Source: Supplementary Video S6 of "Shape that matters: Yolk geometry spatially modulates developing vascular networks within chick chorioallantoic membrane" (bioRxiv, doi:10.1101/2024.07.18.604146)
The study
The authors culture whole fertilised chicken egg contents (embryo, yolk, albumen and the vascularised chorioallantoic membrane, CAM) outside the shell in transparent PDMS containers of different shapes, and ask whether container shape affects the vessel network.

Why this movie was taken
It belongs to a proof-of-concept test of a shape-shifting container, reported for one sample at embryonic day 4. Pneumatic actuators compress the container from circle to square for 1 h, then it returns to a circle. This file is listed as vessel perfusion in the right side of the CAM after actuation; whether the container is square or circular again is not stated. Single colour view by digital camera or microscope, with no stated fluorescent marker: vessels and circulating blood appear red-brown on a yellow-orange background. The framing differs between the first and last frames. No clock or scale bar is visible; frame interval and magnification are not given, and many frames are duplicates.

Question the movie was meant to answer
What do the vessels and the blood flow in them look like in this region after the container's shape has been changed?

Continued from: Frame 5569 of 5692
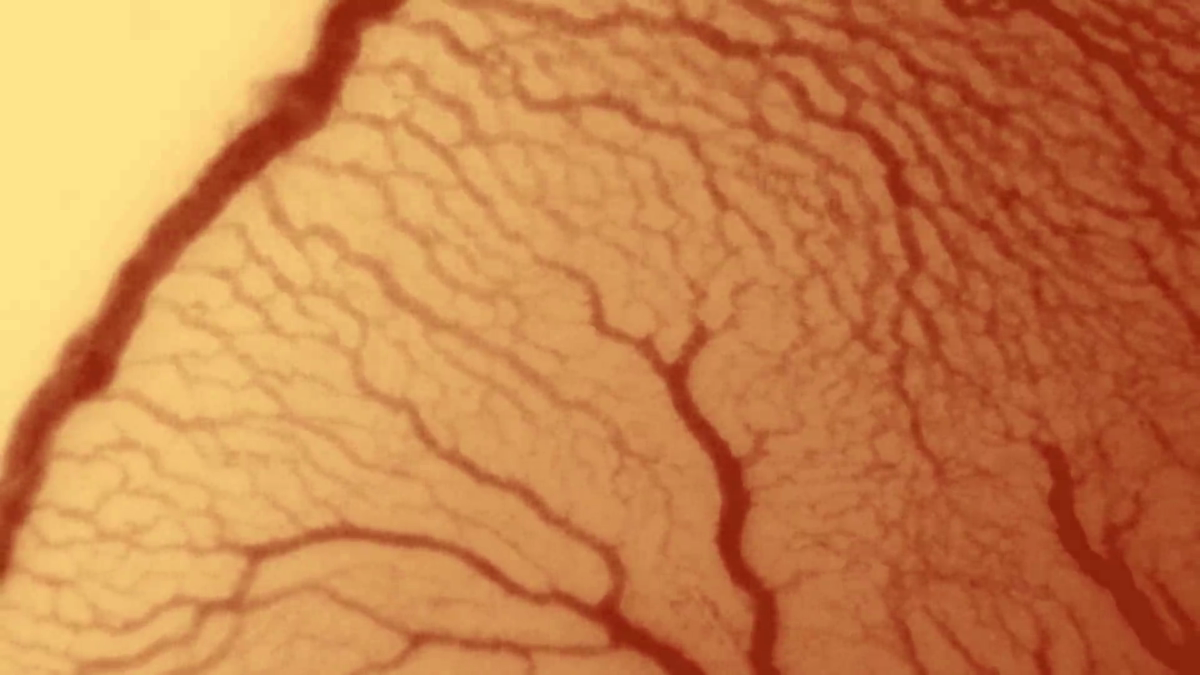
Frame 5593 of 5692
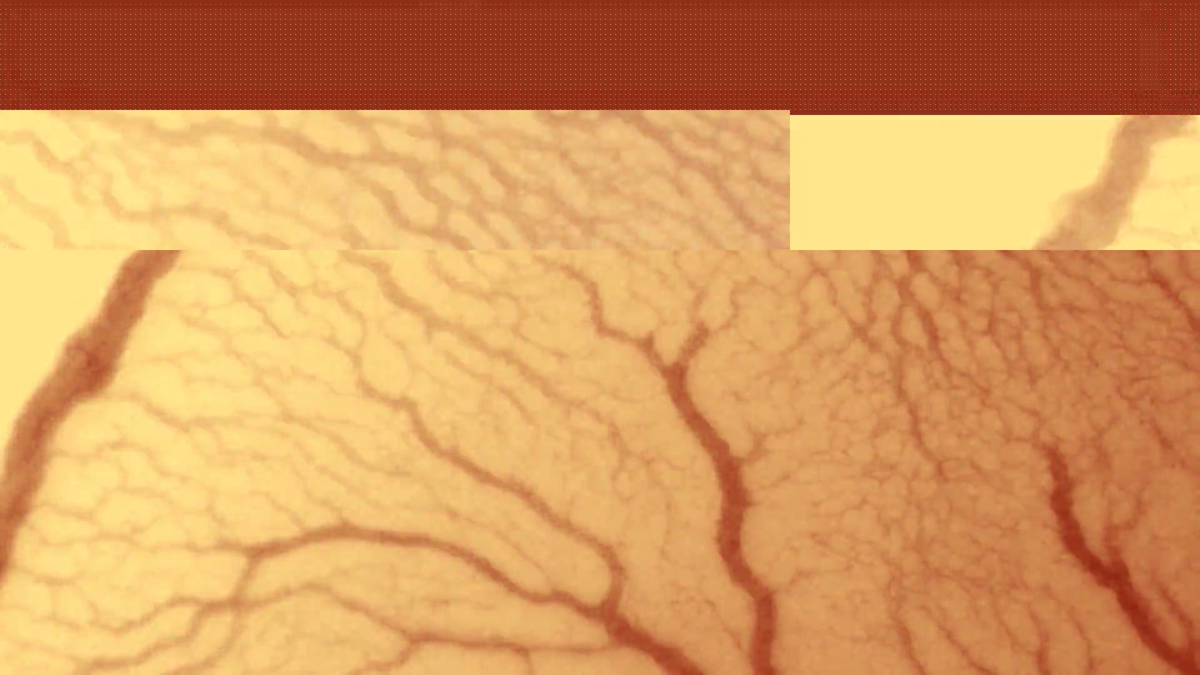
The circulation is unchanged: blood still fills the trunks and mesh, and the central fork, blunt trunk tip and tissue islands hold their places in the intact part of the view. The apparent break in the marginal vessel is another recording fault. Its missing piece, fringe attached, reappears displaced beside the dense plexus, so neither rupture nor a new vessel is involved.

Vessels and the tissue between them pale together as exposure rises, which argues against blood loss. The abruptly ending trunk also looks thinner, but its centre line and side branch stay put. Its shallow blood edges have probably washed out, so this is not convincing constriction, and calibres should be compared only at matched exposure.

With less saturation, the dense plexus beside the bending channel resolves into closed loops around small islands, extending the redundant mesh seen nearer the rim. The rim's dark segment stays fixed, with small uneven patches inside it. The fault and the changing exposure prevent any reading of blood movement in this short interval.

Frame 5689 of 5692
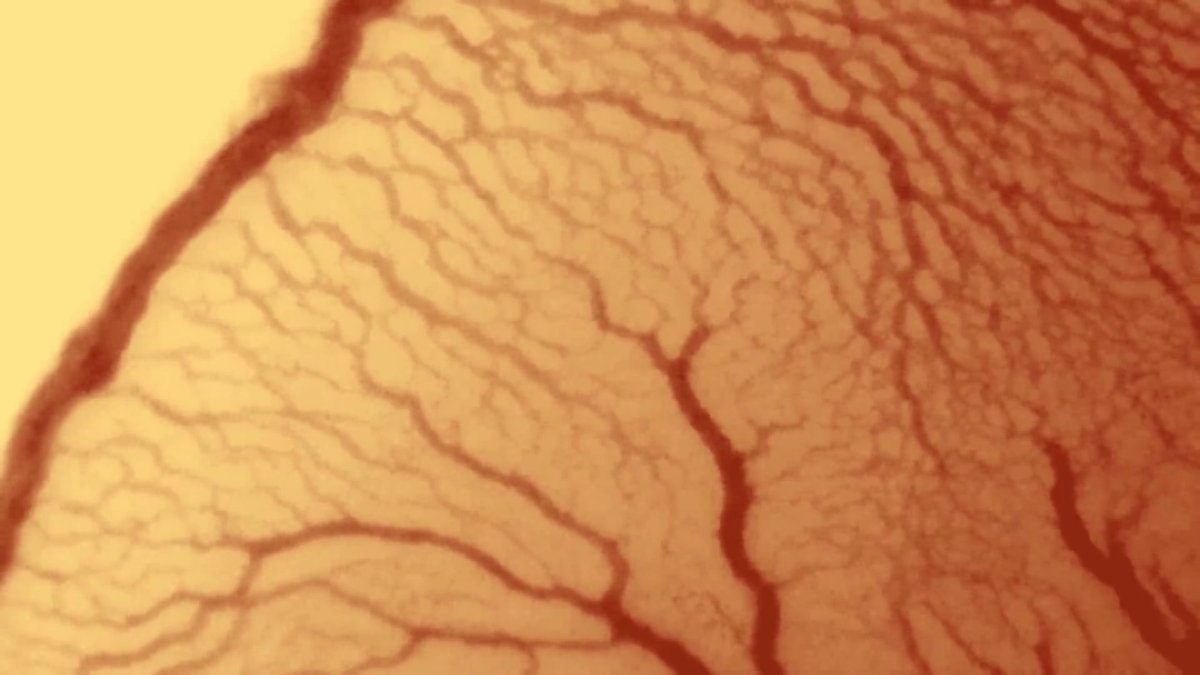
The circulation ends the movie filled, connected and still flowing: once the view settles, red cell patches in the plexus again move toward the rim at their earlier pace. The marginal vessel is one unbroken tube, with its fringe and dark segment in place, confirming that the last break was a recording fault. Vessels and tissue islands darken together early in the interval as exposure falls, so this is not congestion. The abruptly ending trunk regains its thicker look in the darker view, supporting washed-out blood edges over constriction.

In the dense plexus, elongated channels run beside the bending channel and a wider, darker vessel deeper in the bed, with many cross-links between them. Blood has parallel routes here, some probably being enlarged into collecting veins. A dark spot where several channels meet stays put, suggesting a deeper junction rather than a passing red cell cluster.

The bed is thus perfused after actuation, with arteries supplying plexus that drains to the rim, and without visible rupture or bleeding. Without a pre-actuation view no feature can be attributed to the container.

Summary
Extraembryonic vessels exchange blood between the chick embryo and its membranes: arteries branch into a capillary plexus and veins collect from it. Haemoglobin outlines the lumens, and small shifts in red cell density show flow. From frame 1, two trunks share a stem and carry blood outward to tips that break up into mesh, so they are arteries. Blood then crosses the plexus toward a marginal vessel, whose corner appears near frame 571. This direction recurs in every long, steady stretch through the end. The marginal vessel carries blood along the edge of the bed (clearest in frames 2641-4521), away from where a thick, probably collecting, branch joins it (frame 4645). Between the arteries, a bending channel carries blood from its thin tail to its wide end, so it is collecting too. Patches travel several times farther per step in trunks and rim than in plexus. Paling and darkening affected vessels and tissue together, and the rim's breaks near frames 5209 and 5593 were recording faults. I saw no sprouting, pruning, rupture or bleeding. Real durations are unknown.

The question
The movie answers it for this region: after actuation the bed is open and perfused. Arterial trunks, closed capillary loops and a collecting rim form one circuit, and blood moves through it in a consistent direction (plexus in frames 1451-1951, 2641-4521 and 5301-5431; rim in frames 2641-4521). Individual red cells cannot be followed, and without a clock or scale bar, speeds are only relative: plexus patches advance about one channel width per ten frames of the file, rim patches one to two rim widths. Flow in the thick branch and in the abruptly ending trunk is less certain. With one sample, no pre-actuation view and unstated container shape, the movie cannot show whether shape changed the network or its flow.

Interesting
1. The rim matches the sinus terminalis, the thick vessel bounding the yolk sac's vascular area [PMC11785533]: it has no resolved network outside it (frames 4881 and 5209) and plexus blood flows toward it. The authors' actuation movie also shows a ring vessel around the vascular area. This bed is therefore probably yolk sac rather than CAM, which could respond differently to the container. I am fairly confident; tracing vessels to the vitelline or allantoic stalk, and histology, would test it.

2. Arteries and the bending channel taper oppositely into shared mesh and carry blood to and from it (frames 11-351, 1051-1851 and 4941). This is probably an arteriovenous interface where flow is carving veins from plexus. Confidence in the directions is good, in the carving moderate; later imaging plus ephrinB2 and EphB4 staining would test it.

3. Elongated parallel meshes surround the bending channel, whereas loops near the central fork are rounder (frames 2605 and 5689). Flow or membrane tension could align them; confidence in either cause is low. Map mesh orientation, flow and strain before and after actuation, with unactuated controls.

4. Landmarks drew together by roughly 10% between rim and inner trunks and 6% at right angles from frame 571 to 4521, fading to almost nothing by the end. The membrane or yolk may have been settling, but a slow tilt or camera change could mimic this. Confidence in the cause is low; a fixed camera with a scale marker and an unactuated control would test it.

